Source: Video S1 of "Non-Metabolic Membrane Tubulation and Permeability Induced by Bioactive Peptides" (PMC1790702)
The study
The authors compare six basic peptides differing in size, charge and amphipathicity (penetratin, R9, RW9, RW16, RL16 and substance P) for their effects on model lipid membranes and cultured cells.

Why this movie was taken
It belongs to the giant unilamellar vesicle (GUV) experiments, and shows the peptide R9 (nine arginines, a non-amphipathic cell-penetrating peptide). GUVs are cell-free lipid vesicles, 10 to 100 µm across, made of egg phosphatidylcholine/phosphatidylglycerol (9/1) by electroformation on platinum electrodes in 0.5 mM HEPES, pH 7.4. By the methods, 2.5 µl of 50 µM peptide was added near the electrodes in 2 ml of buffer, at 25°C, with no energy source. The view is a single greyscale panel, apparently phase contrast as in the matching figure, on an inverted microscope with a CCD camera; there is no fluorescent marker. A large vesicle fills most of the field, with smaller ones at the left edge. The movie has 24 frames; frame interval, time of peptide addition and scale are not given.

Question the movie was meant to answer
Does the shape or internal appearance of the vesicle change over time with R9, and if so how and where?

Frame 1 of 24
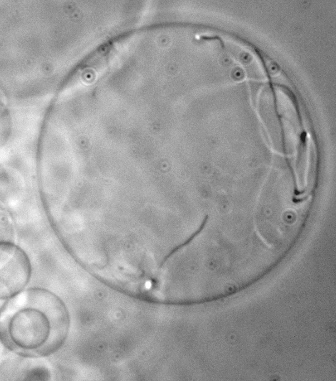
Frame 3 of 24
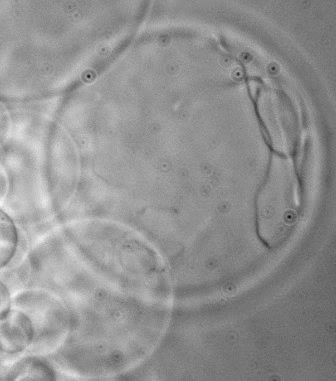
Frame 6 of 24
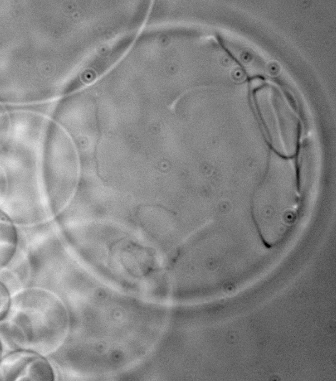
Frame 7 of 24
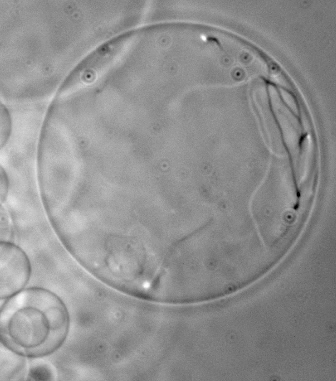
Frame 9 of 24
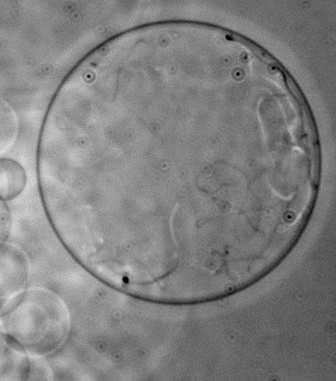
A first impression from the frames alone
A focus sweep before the fine threads may be a built-in baseline, with a probable break in the record between frames 7 and 8. Seen: frames 1-7 pass through several depths and return, with the flank strands keeping nearly the same paths (frames 2 and 7 are almost alike). Fine threads appear only near the lower knot and as one long thread on the opposite side. In frame 8 the large overlapping vesicle and nested neighbour seen in frame 7 are gone or much weaker, and a fine kinked tangle lies beside the flank loops, where none of the sampled depths had shown one. Inference: frames 1-7 work as a crude z-series, so focus alone is a weaker explanation for this first tangle than for later single-plane changes. A time gap, a stage move or peptide arrival may lie between frames 7 and 8. The tangle could still have been carried in during such a gap, and sampled depths need not cover the whole lumen.

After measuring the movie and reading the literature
Refocusing confounds the first visible thread tangle
In one movie, the first seven pictures of an artificial membrane bubble are an up-and-down focus scan, and the tangle of fine tubes in picture eight appears together with a change to a focus plane the scan had not covered, so it cannot be shown to be new.

First, what cannot be tested: this movie has no clock, no mark of peptide addition, no earlier frame in the plane of frame 8 and no buffer-only partner. Whether the tangle is new, and why, stays inferred, from one vesicle in one movie.

The description is right. The rim's dark fringe moves inward and back over frames 1-7 (139.5 to 117.5 to 138.5 px). Frames at matched focus look alike (2 and 7, 3 and 6: r=0.60 and 0.68). A fine kinked tangle is unseen in 7 of 7 earlier frames and plain in frames 8-10.

The baseline reading is weak. Frame 8 lies just outside all seven scanned planes: its fringe is at 141 px, and the upper-left neighbour continues the same trend. The vesicles that seemed to vanish are defocused. Fine threads are sharply sectioned: the long thread of frame 6 is gone in frames 2, 7 and 1. The sweep thus stops short of the plane where the tangle shows, in a vesicle that already holds thick and fine tubes.

The break is only partly supported. A focus change at 7-8 is shown. Beyond that, tube patterns persist in 5 of 5 matched pairs of the sweep (r=0.53-0.70), even five steps apart, but in none of 16 consecutive pairs from frame 8 on (0.04-0.32). Sparser recording or more mobile tubes would both do this. Some measurements speak against a long gap exactly at 7-8. Refocused pairs inside the sweep are just as low. The vesicle centre moves 0.7 px there and first jumps, by 7.3 px, at 10-11. Neighbours at 9-10 match as well as at 2-7 (0.95). Sister movie S2 shows that the authors did change intervals and refocus, but this is precedent only.

I put a really new tangle at about 55% and focus alone at about 40%. Frame 1 is close in focus and lacks it, but is not the same plane, and the thread signal in that region falls again by frame 12. Peptide arrival between 7 and 8 is unlikely, as tubes precede it, though electroformed charged vesicles can hold inward nanotubes without peptide (PMC6081385).

The biology is in the paper: R9 tubes fill vesicles within 20 minutes, and Fig 2A shows a local fine tangle. The step at frame 8 is confounded by how the movie was taken. What remains is a caution: S1 should not be read as a uniform, single-plane time series.

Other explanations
1) Focus alone, tangle already at an unsampled plane (about 40%). For: frame 8 lies outside 7 of 7 planes; the long thread of frame 6 is gone in 2, 7 and 1, with only other stretches in 3 and 4; the knot tangle is lost at the step to 8. Against: 1 to 8 is a small step (neighbour fringe 2.5 px, against 4 px from 7 to 1).
2) Sparser recording after the sweep (about 50%). For: interior r drop, 5 of 5 against 0 of 16; S2 shows changed intervals. Against: neighbours at 9-10 stay at r=0.95 and the centre is steady until 10-11.
3) Same interval, but tubes in the later frames are more mobile or lie in a plane of thinner, floppier tubes (about 40%). For: interior changes while neighbours do not at 9-10. Against: no independent clock. Rivals 2 and 3 concern timing and can hold along with 1.
4) Peptide arrived between 7 and 8, so 1-7 is pre-peptide (about 7%). Against: tubes are present in all 7 frames. Would need pre-existing tubes, which electroformed charged vesicles can show (PMC6081385).
5) Stage move (under 3%): centre moved 0.7 px.

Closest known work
PMC1790702 (source, opened in passages): same movie and peptide; reports tubes invading the lumen, not the sweep. Nearest result, and it leaves nothing biological as new; what remains is a caution about the movie's focus and timing.
PMC2276244 (passages opened): same group, penetratin tubes in PC and PC/PG vesicles; different peptide.
PMC6081385 (passages opened): electroformed charged vesicles, also on platinum, show inward nanotubes without peptide; differs in DOPC/DOPG (8/2) and confocal imaging, with deflation for much of the tubulation.
PMC5264427 (abstract only): influenza C M1 induces inward tubes in negative giant vesicles.
PMC6843195 (abstract only): nona-arginine KR9C on anionic membranes of different stiffness.

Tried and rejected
My first reading, that the low 7-8 correlation shows a time break there, was withdrawn: refocused pairs within the sweep are equally low, and the centre and neighbours show no matching jump. Template matching of the tangle was rejected on its positive control. Whole-frame correlation after frame 8 is rim-dominated and was replaced by interior correlation. Plain-background correlation at right does not discriminate well (nulls 0.21-0.43). Ridge area mixes thick and thin tubes. Departure of the neighbour vesicles was rejected. Absolute depth was not computed: no scale or optics. A high-gain view saturated.

